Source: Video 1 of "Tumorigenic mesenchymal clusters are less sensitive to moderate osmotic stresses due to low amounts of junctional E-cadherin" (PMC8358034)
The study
The authors culture small clusters of non-tumorigenic or tumorigenic cells, add PEG 300 to the medium to apply moderate hyperosmotic stress, and test whether migration, stiffness and cell volume change and whether cell-cell adhesion plays a part.

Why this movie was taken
According to the supplement's list, it is the untreated control for MDCK, a kidney epithelial line used as a model of strong cell-cell adhesion. Clusters sit on glass (fibronectin-coated, per the main text) in ordinary isotonic medium, without PEG. Live nuclei are labelled with SiR-DNA (white/grey) and imaged with a 20x lens on a Leica SP5 microscope. Coloured boxes and dotted lines appear to be the overlay of the Matlab tracking program, marking tracked cells and their trajectories; they are not fluorescence. Single panel; 96 frames over a stated 8 h, so about 5 min apart (calculated). No clock or scale bar is printed. The cell line is known only from the supplement's list; nothing in the frames confirms it.

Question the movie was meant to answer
How do cells in MDCK clusters move over 8 h in normal medium, how far and how fast?

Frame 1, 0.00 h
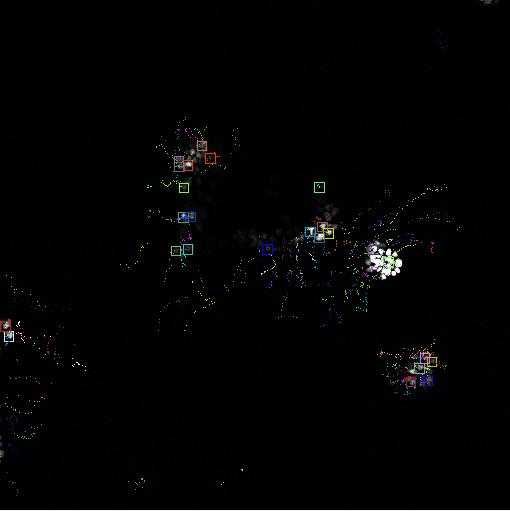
MDCK cells are kidney epithelial cells that hold their neighbours through E-cadherin junctions, which catenins couple to contractile actomyosin. On fibronectin, integrins give them traction. In other work, cells at the edge of such islands extend Rac-driven lamellipodia and pull outward, while the junctions transmit that pull to followers, so a cluster spreads or drifts together according to the balance between traction and cohesion. The study asks whether PEG 300, by drawing water out of the cells, shifts that balance; this untreated control supplies the baseline distance and speed.

Only DNA is labelled, so nuclei stand in for cell positions, and junctions and protrusions must be inferred. The cells start as separate islands in different states. One is a tight rosette of about twenty or more closely packed bright nuclei, probably a rounded, possibly multilayered cluster that has barely spread. Others are looser and dimmer, including a patchy column of nuclei that suggests cells already spread on the glass. The rosette's brightness may reflect stacked nuclei, dye uptake or focus, so it need not mean more DNA per cell.

Dotted tracks already surround the islands at time zero, so they probably plot the whole recording and are not evidence of movement yet.

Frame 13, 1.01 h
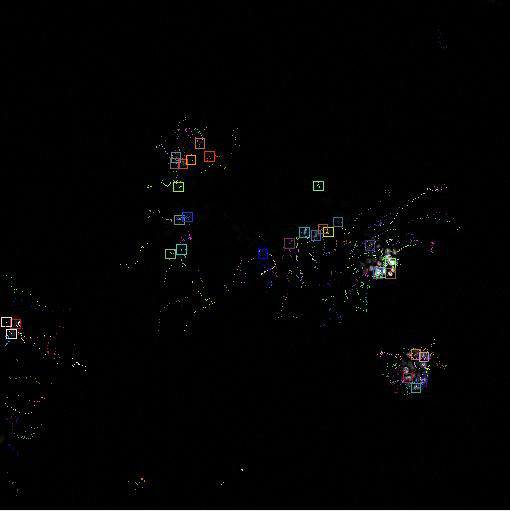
The MDCK cells have moved only a little in the first hour, and unevenly. In the first ten minutes nuclei in every island, and the isolated one, step the same way by about a third of a nuclear diameter; that is the field shifting, not migration. After that, column nuclei creep by a third to half a diameter, its top and bottom beginning to part, which does not yet show a coupled sheet. The upper left-edge nuclei advance by about half to one diameter. In the row, the cell nearest the rosette moves over one and a half diameters toward it. The isolated cell barely moves. Edge cells with open substrate beside them probably gain traction first, though protrusions are not visible.

The rosette stays compact and nearly in place. Its nuclei become easier to tell apart, but because it also dims, this is only weak evidence of loosening; cohesion and tension may still outweigh spreading.

The SiR-DNA signal falls within ten minutes in the column and row and through the whole hour in the rosette, but hardly in the lower island. Uneven loss suggests focus change or dye redistribution as well as bleaching, rather than DNA loss, so newly appearing or vanishing tracking boxes need not mean division or death.

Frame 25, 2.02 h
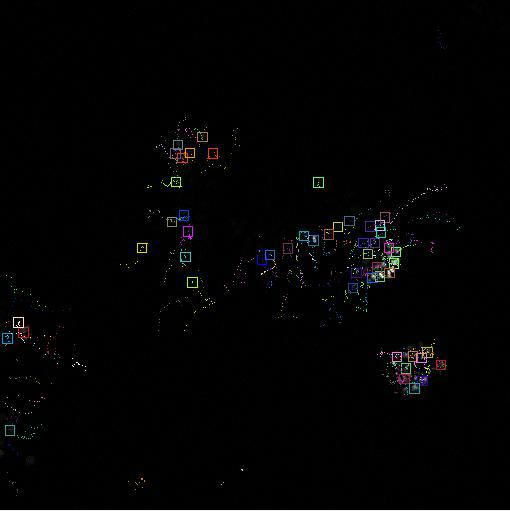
The MDCK rosette is now spreading, so cohesion no longer holds it compact as the previous note suggested. Its nuclei separate in opposing directions, some away from the core on one side and others on the far side; the fastest rim nuclei gain one and a half to two nuclear diameters within the hour, while core nuclei move a third or less. Rim cells are probably gaining traction on fibronectin and drawing neighbours out of a stacked mass, while junctions keep most of them grouped. The many new tracking boxes probably mark nuclei that became separable, since such an increase is too fast for division.

The spread column also lengthens: its upper cells move outward while its lower cells move the opposite way, as expected if both ends pull. In the middle row, the cells nearest the rosette move toward it, narrowing the gap, though contact cannot be judged without a membrane marker. The left-edge island keeps advancing, while the isolated cell has barely moved, so migration remains uneven.

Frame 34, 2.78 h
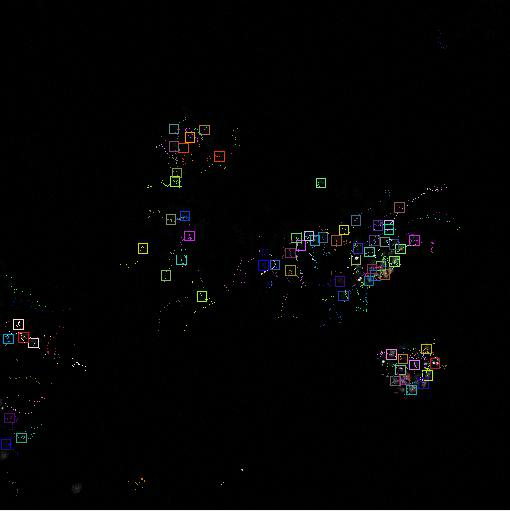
The MDCK islands keep spreading by moving apart at their margins. In the rosette beside the middle row, upper and far-side nuclei advance outward by about one to nearly three nuclear diameters, while lower nuclei move the opposite way, leaving a bright, crowded remnant. That fits rim cells pulling on fibronectin faster than the core can flatten. The nearer cells of the row move the same way as the upper rosette, by about half to two-thirds of a diameter and in constant order, so the gap is no longer closing. Junctional coupling could explain this, but so could independent cells sharing a direction.

The spread column gives clearer evidence of opposed pulling: its top and bottom cells move apart while its middle hardly moves. The separate lower island instead stays compact, shifting mostly together while some nuclei rearrange. At the left edge, the lower cells advance but the upper ones slow.

One dim, untracked nucleus below the left-edge island moves over four diameters, several times farther than the tracked nuclei. It advances smoothly in one direction at similar steps while growing sharper, which fits a single cell crawling fast and settling onto the glass better than one drifting loose, though weak attachment remains possible.

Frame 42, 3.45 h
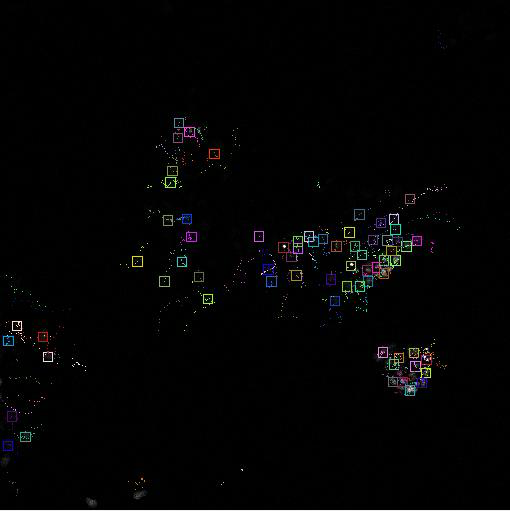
The MDCK islands keep spreading, but edge cells now outpace those behind them. At the left edge, two front cells advance steadily by about two nuclear diameters while the two behind them barely move. The front cells are probably pulling on fibronectin with little of that force reaching the rear; whether junctions stretch or break cannot be seen.

The rosette's rim moves outward on opposite sides around a nearly stationary core. The nearer row cells keep moving, by over half a diameter, at about half the pace of the foremost upper rim nucleus, but no longer in the same direction: one continues outward while the one behind it veers aside. Coupled following is therefore possible but loose. The column still lengthens at both ends. In the compact lower island, the upper nuclei shift sideways past a nearly fixed base, suggesting internal shear rather than whole-island drift.

The isolated cell's nucleus brightens briefly and compactly, then dims and loses its track. Mitotic condensation, death or focus change could explain this; no daughter pair is clear enough to confirm division.

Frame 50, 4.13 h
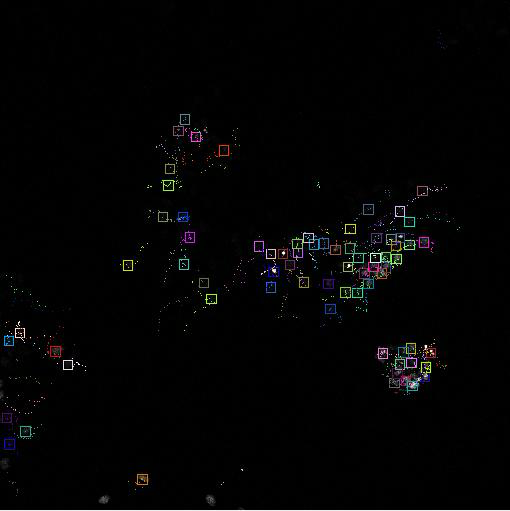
The MDCK cluster edges keep advancing, and cohesion now seems to work over short range only. At the left edge, the leader moves steadily by about two nuclear diameters, and the cell just behind starts later but then keeps its spacing. The rear pair lags, widening the gap behind them. The front two are probably coupled through a junction or following a shared cue, with little pull reaching the rear.

The rosette goes on flattening: its upper and far-side rim moves outward by one to one and a half nuclear diameters, lower nuclei move less in the opposite direction, and the crowded core hardly shifts. Traction therefore probably acts mainly at the rim. In the column, the top cells and outlying lower cells diverge around a slow middle, while the lower island stays compact.

In the row, one nucleus turns compact and bright near the end. Mitotic condensation, death or focus change could explain it; no daughters have appeared.

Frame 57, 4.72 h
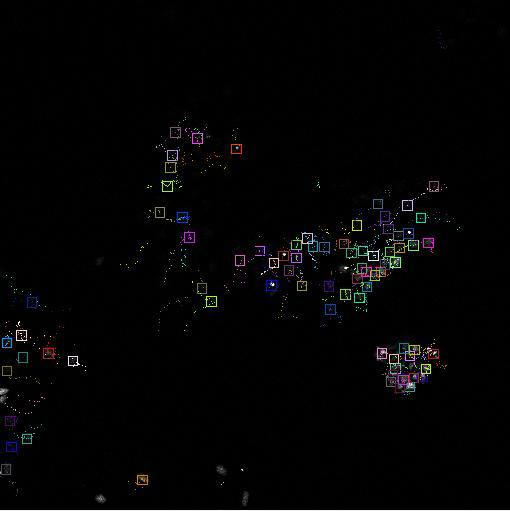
The MDCK rosette now spreads mainly in one direction. Its upper rim nuclei advance about one nuclear diameter in 35 minutes, while the lowest nuclei almost stop and the crowded core loosens only slightly. Traction has probably become stronger at the upper rim than opposite it, with junctional and cortical tension still restraining the core.

At the left edge, the leader advances, then turns aside and slips back slightly, while the cell behind retreats steadily. Their widening gap weakens my earlier suggestion that they move as a coupled pair; a junction may have stretched or parted, or each cell may be repolarizing separately. The column largely stalls except for one upper cell moving outward by about a nuclear diameter.

In the row, a compact bright nucleus travels over one nuclear diameter, mostly early, then slows. It stays bright without visible daughters, so slow mitosis or a dying, rounded cell both remain possible. The lower island stays compact, and the tracked lone cell below the column barely moves.

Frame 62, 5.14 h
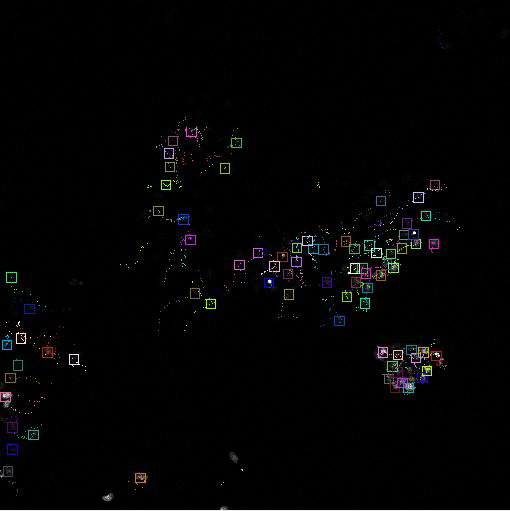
The MDCK rosette is spreading from opposite sides again, so the one-sided spread of the last note was temporary. One upper rim nucleus advances by over a nuclear diameter, the lowest moves about as far the other way, and the core creeps. Individual rim cells probably pull in bouts: the foremost upper nucleus has nearly stopped while the one behind closes on it. In the row, an underside nucleus rests about ten minutes, then moves over a diameter away from its neighbours, which hardly shift, so coupling there looks weak.

In the lower island the upper nuclei slide past a steadier base, and nearly all tracked nuclei step the same way round its centre by about half a diameter, which fits slow rotation as well as shear. At the left edge the leader stalls.

The row's compact nucleus has stayed bright for about an hour without daughters, making normal mitosis less likely than arrest or death. Near the column's top, one bright nucleus is claimed by two tracks in turn rather than splitting, so the swap is a detection ambiguity, not division.

Below the clusters, an untracked lone nucleus moves steadily nearly two diameters while the tracked loner barely shifts, so isolation alone does not set speed.

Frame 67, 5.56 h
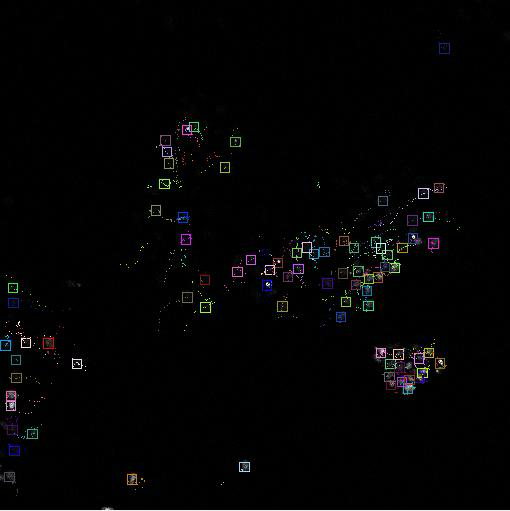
The MDCK row now moves more collectively, so my judgement of weak coupling there was too strong. Its underside nucleus keeps advancing steadily by over a diameter, and most neighbours follow the same way by about half that. Junctions probably pass on some pull, with loss or delay, though a shared cue would look similar.

The rosette's spread slows: its upper rim gains only about half a diameter, and the lowest nucleus edges out, then slips back, as expected if protrusions lose grip between bouts. In the compact lower island the turning weakens: only somewhat more than half of the nuclei still step clockwise, so a sustained rotation is not established. At the left edge, two upper nuclei converge, one of them retreating nearly two diameters, while the leader's gap widens.

Beside the column's top, a compact bright nucleus and a dimmer neighbour hold two adjacent tracks for about fifteen minutes. Sister nuclei should look alike, so this unequal pair fits two separate cells, or one dying beside another, at least as well as division. The row's compact nucleus remains undivided. The tracked loner reverses and moves about a diameter, so its earlier stillness was a pause.

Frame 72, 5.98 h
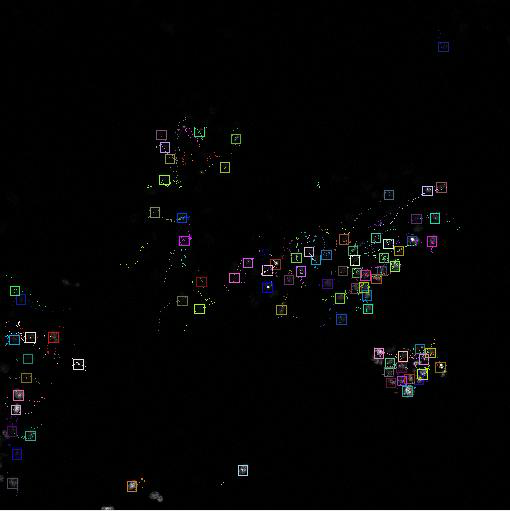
At the left edge, the MDCK followers now advance while the leader stays stalled. Several rear nuclei move about a nuclear diameter forward, mostly in the second half of the interval, and the row behind the leader closes up. My earlier picture of a passive rear was too simple: these cells probably generate their own traction, or receive pull after a delay.

The row keeps shifting together by about half a diameter, and its underside nucleus no longer outpaces its neighbours, so coupling or a shared cue still fits. The column resumes lengthening at both ends. In the rosette, a nucleus behind the upper rim gains most of a diameter while the foremost barely moves, consistent with rim cells pulling in bouts. Most of the lower island's nuclei again step weakly clockwise, which allows slow rotation.

At the column's top, the compact bright nucleus loses its track as its neighbour moves away, and remains as a small, dimming body. Shrinkage without a matching sister fits death better than decondensation after mitosis, though focus loss is possible. The row's compact nucleus remains undivided.

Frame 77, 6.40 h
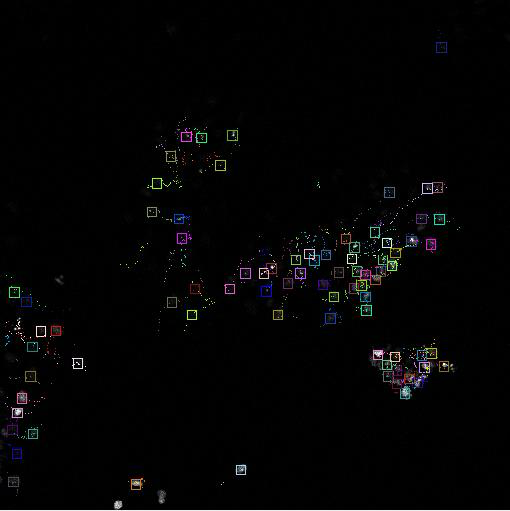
The MDCK column is again stretching at its lower end: three neighbouring nuclei move steadily away from its nearly stationary middle, each by about a nuclear diameter and in a similar direction. At its top, one tracked nucleus slips inward, but a dim untracked nucleus beyond it moves outward by about a diameter, so both ends still extend. The cells at the row's near end also turn toward the lower column's heading, by about a diameter and mostly late, while those nearer the rosette hardly move. Junctional coupling over a few cells, or shared local polarity, could explain both.

At the left edge, one follower advances by over a diameter behind a stalled leader and another slides as far sideways, while most gain less than half, so the advance is led by single cells. Behind them a tracked follower's nucleus condenses abruptly and within ten minutes breaks into two or three compact bright pieces. Apoptotic fragmentation fits best, but a separating anaphase pair is not excluded. The rosette's lowest nucleus moves sideways by a diameter, but its foremost upper nuclei stall.

In the lower island most nuclei now step against the supposed clockwise turn, so sustained rotation looks doubtful. The row's compact nucleus finally fades without visible daughters, fitting death, detachment or focus loss better than completed division.

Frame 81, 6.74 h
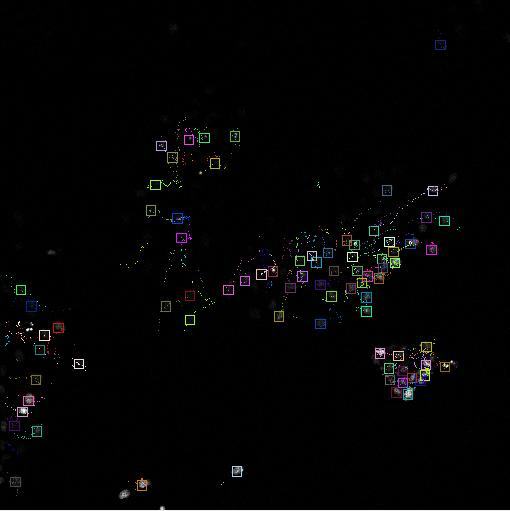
The MDCK followers at the left edge keep closing on a stalled leader. Most front and middle nuclei move steadily forward by about half to most of a diameter while it hardly shifts. This strengthens the case that they generate their own traction rather than being towed. The broken, compact nucleus among them stays bright and is carried forward about a diameter with its neighbours, so junctions or crowding may move a cell that is probably dying. Lone cells elsewhere move in different directions, so stage drift is unlikely.

In the column, the three lowest nuclei continue outward by about half to most of a diameter from a nearly fixed middle, and a dim nucleus at its top moves out by about one diameter, suggesting persistent polarity at both ends. The rosette's far-side rim creeps out by about half a diameter while its crowded core holds. At its upper tip, one of two adjacent tracks ends, but a dim nucleus remains visible beyond the tracked one, so this is a lost track rather than a lost cell. An underside nucleus between row and rosette moves outward by about a diameter, mostly early, then slows; its neighbours follow little, so coupling there is again weak.

In the lower island, small steps follow no common turn, further weakening rotation.

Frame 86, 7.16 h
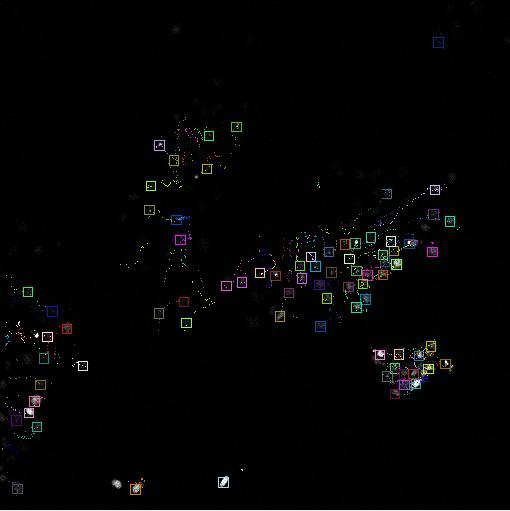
At the left edge, MDCK followers still close on the stalled leader, but now one upper cell far outpaces them: its nucleus advances steadily by about two diameters while neighbours gain roughly half to one. Such a lone burst suggests the cell has its own traction, with junctions allowing slippage.

The column keeps lengthening. Its lowest nuclei move outward by half to one diameter from a nearly fixed middle, and one top nucleus moves the opposite way, though another slips inward. The rosette's far-side rim creeps out, while its lowest nucleus slides sideways toward the row by about a diameter after a brief pause.

In the compact lower island, base and far-side nuclei now stream counterclockwise while others barely move, so local rearrangement fits better than the clockwise rotation I first proposed.

One lone cell beneath the clusters speeds up, travelling over 1.5 diameters as its nucleus becomes brighter and elongated. Deformation during migration, chromatin condensation or focus change could explain this; no division is visible.

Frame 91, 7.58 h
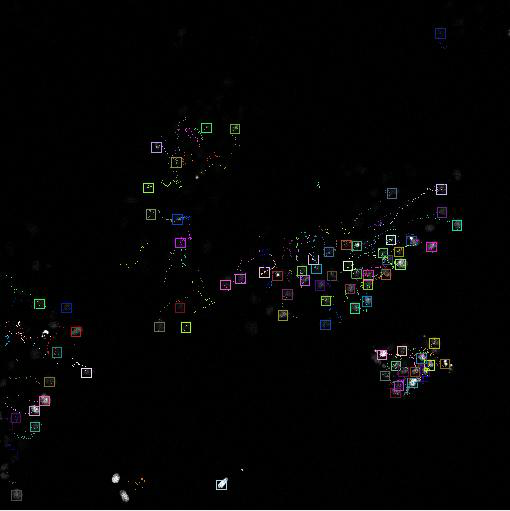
The MDCK island at the left edge keeps moving as a broad front, and its stalled leader has started again, though in a different direction. Upper and middle followers advance steadily by about one to one and a half nuclear diameters. The leader rests for about fifteen minutes, then slips sideways by most of a diameter. Followers that keep going whether the leader rests or turns probably have traction of their own; its restart may be repolarization or a push from behind. Rearmost nuclei barely move, so movement still varies within the island.

The column lengthens again: one lowest nucleus moves outward by over a diameter and one top nucleus by most of one, while the middle creeps. The rosette's upper and far-side rim also edges outward, at about half to most of a diameter. The lower island shows only small local shifts.

Beneath the clusters, one lone cell swings around its neighbour without closing the distance, which could be contact or independent crawling. The elongated bright nucleus now nearly stops and remains undivided.

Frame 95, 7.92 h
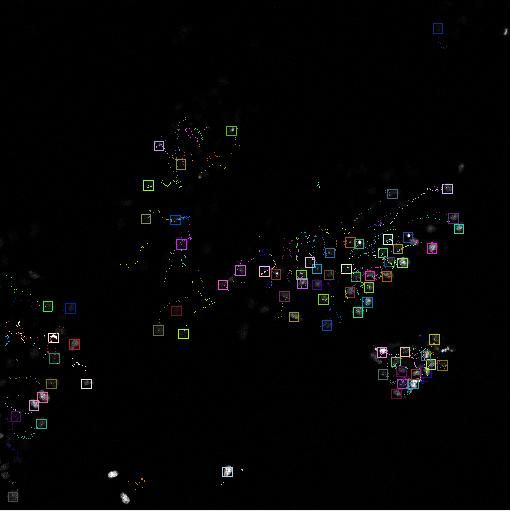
At the left edge, the MDCK leader keeps to its new heading and is joined by an upper neighbour; both nuclei slide along the island's front by just over a diameter at a steady pace. Shared polarity or junctional coupling could explain this. Followers above and below gain roughly half to most of a diameter forward, but one between them slips back, so cohesion still allows rearrangement.

In the rosette, one far-side rim nucleus advances over a diameter, fast then slower, while the core barely shifts. A row underside nucleus moves about a diameter toward the rosette as its nearest neighbour eases the opposite way, again suggesting individual traction. The column lengthens only at its lower end.

The elongated lone nucleus resumes moving and rounds up without dividing, so reversible deformation during migration now seems likelier than mitosis.

Near the movie's end, untreated clusters remain recognisable: movement is intermittent, strongest at margins and locally coordinated.

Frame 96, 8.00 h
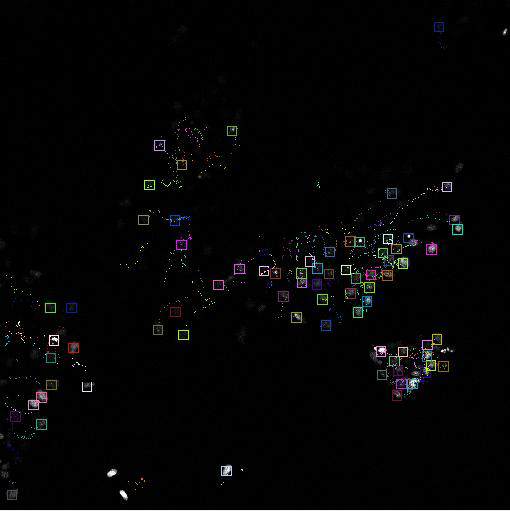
The MDCK cells barely move in these last five minutes: most nuclei shift by a small fraction of a diameter, as expected for a slow epithelium, and the core of the rosette holds. One of the larger steps, about half a diameter, is by the nucleus at the end of the row farthest from the rosette, which heads toward the column as its neighbour lags. At the left edge, the leader and its upper neighbour shift about a third of a diameter along the front, keeping their shared heading. In the lower island one nucleus loses its track but stays visible, so this is a detection gap, not death.

Over 8 h in isotonic medium, the islands loosened and reshaped without dispersing, and row and rosette now form one continuous patch of nuclei. One rosette rim nucleus has ended nine to ten nuclear diameters from where its track began at about 1.3 h, while many interior trails stay short and winding. Dim untracked nuclei lie beyond the tracked rim of the rosette and the column's top, so the boxes understate how far these islands reach. Probably rim traction on fibronectin works against junctional cohesion, though neither was imaged. Without a scale bar, absolute speed cannot be read here, and any PEG effect needs the treated movies.

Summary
MDCK islands in isotonic medium spread through cells that, in other work, pull on fibronectin by integrins while E-cadherin junctions and actomyosin hold neighbours together. Only nuclei were imaged, so traction and cohesion are inferred. At 0 h the rosette was packed and bright. By 2.02 h its nuclei were separating, and by 3.45 h its rim was moving outward around a nearly stationary core; row and rosette later formed one patch. One rim nucleus advanced about six to seven nuclear diameters between 3.45 and 8.00 h, while a tracked core nucleus ended less than one from its start. Rim cells stalled and restarted, as expected if protrusions grip in bouts. The spread column lengthened at both ends; after 6 h its tracked nuclei did so mainly at the lower end, but a dim untracked nucleus also moved out at the top. At the left edge the leader stalled from about 5 to 7 h while followers kept advancing, probably under their own traction. The lower island stayed comparatively compact and rearranged locally. At 8.00 h the islands were looser but still recognisable as groups.

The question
The movie answers this partly. Untreated MDCK cells move slowly, intermittently and unevenly, fastest at many margins and slowest in crowded cores. Median net movement over one-hour windows was about 0.7 to 0.9 nuclear diameters in the rosette, row, column and lower island, and about 1.3 at the left edge; the fastest nuclei covered over three. The 3.45, 5.56, 6.74 and 8.00 h frames show it best: the rosette's leading rim averaged roughly 1.5 diameters per hour over that time and the left-edge leader about one. If nuclei are 10–15 µm wide, which I am assuming, the typical hourly movement is about 7–14 µm and the leading rim about 15–23 µm/h. In other work, side cells of released MDCK patches moved at about 4–11 µm/h (PMC4831833). Exact speeds need a scale. A shared field shift in the first ten minutes, tracking gaps, few early tracks and dim nuclei never tracked limit averages. The SiR-DNA signal also changed unevenly, fading in the rosette but rising in the lower island and lone cells. This control alone cannot show an effect of PEG or a role for adhesion.

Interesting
First, left-edge followers outran their leader: one upper follower, after first retreating, gained about six diameters from 5.56 to 8.00 h, while the leader gained about two and a half. MDCK cells can crawl by cryptic lamellipodia under their neighbours (PMC8784505). I am fairly confident of the motion, less of the cause. Traction force microscopy with mosaic actin labelling would test it.

Second, the rosette spread widely while the lower island stayed compact in the same medium. Initial packing or stacking, junction tension or local fibronectin could set this. The contrast is clear but rests on few islands; confocal stacks, E-cadherin labelling and micropatterned fibronectin would separate these causes.

Third, some nuclei turned compact and bright without clear division. A row nucleus did so from about 4.1 to 6.4 h, and a left-edge nucleus condensed at about 6.15 h, broke into pieces and stayed bright, which fits apoptosis best. The lone nuclei instead brightened gradually and severalfold over hours, so dye uptake or focus may explain them better than condensation. SiR-DNA caused DNA damage responses and G2 arrest in human cells (PMC5962532), so dye stress is possible here. My confidence in death is moderate for the fragmented nucleus and low for the others; test with phospho-histone H3, caspase reporters and dye-free or low-light controls.

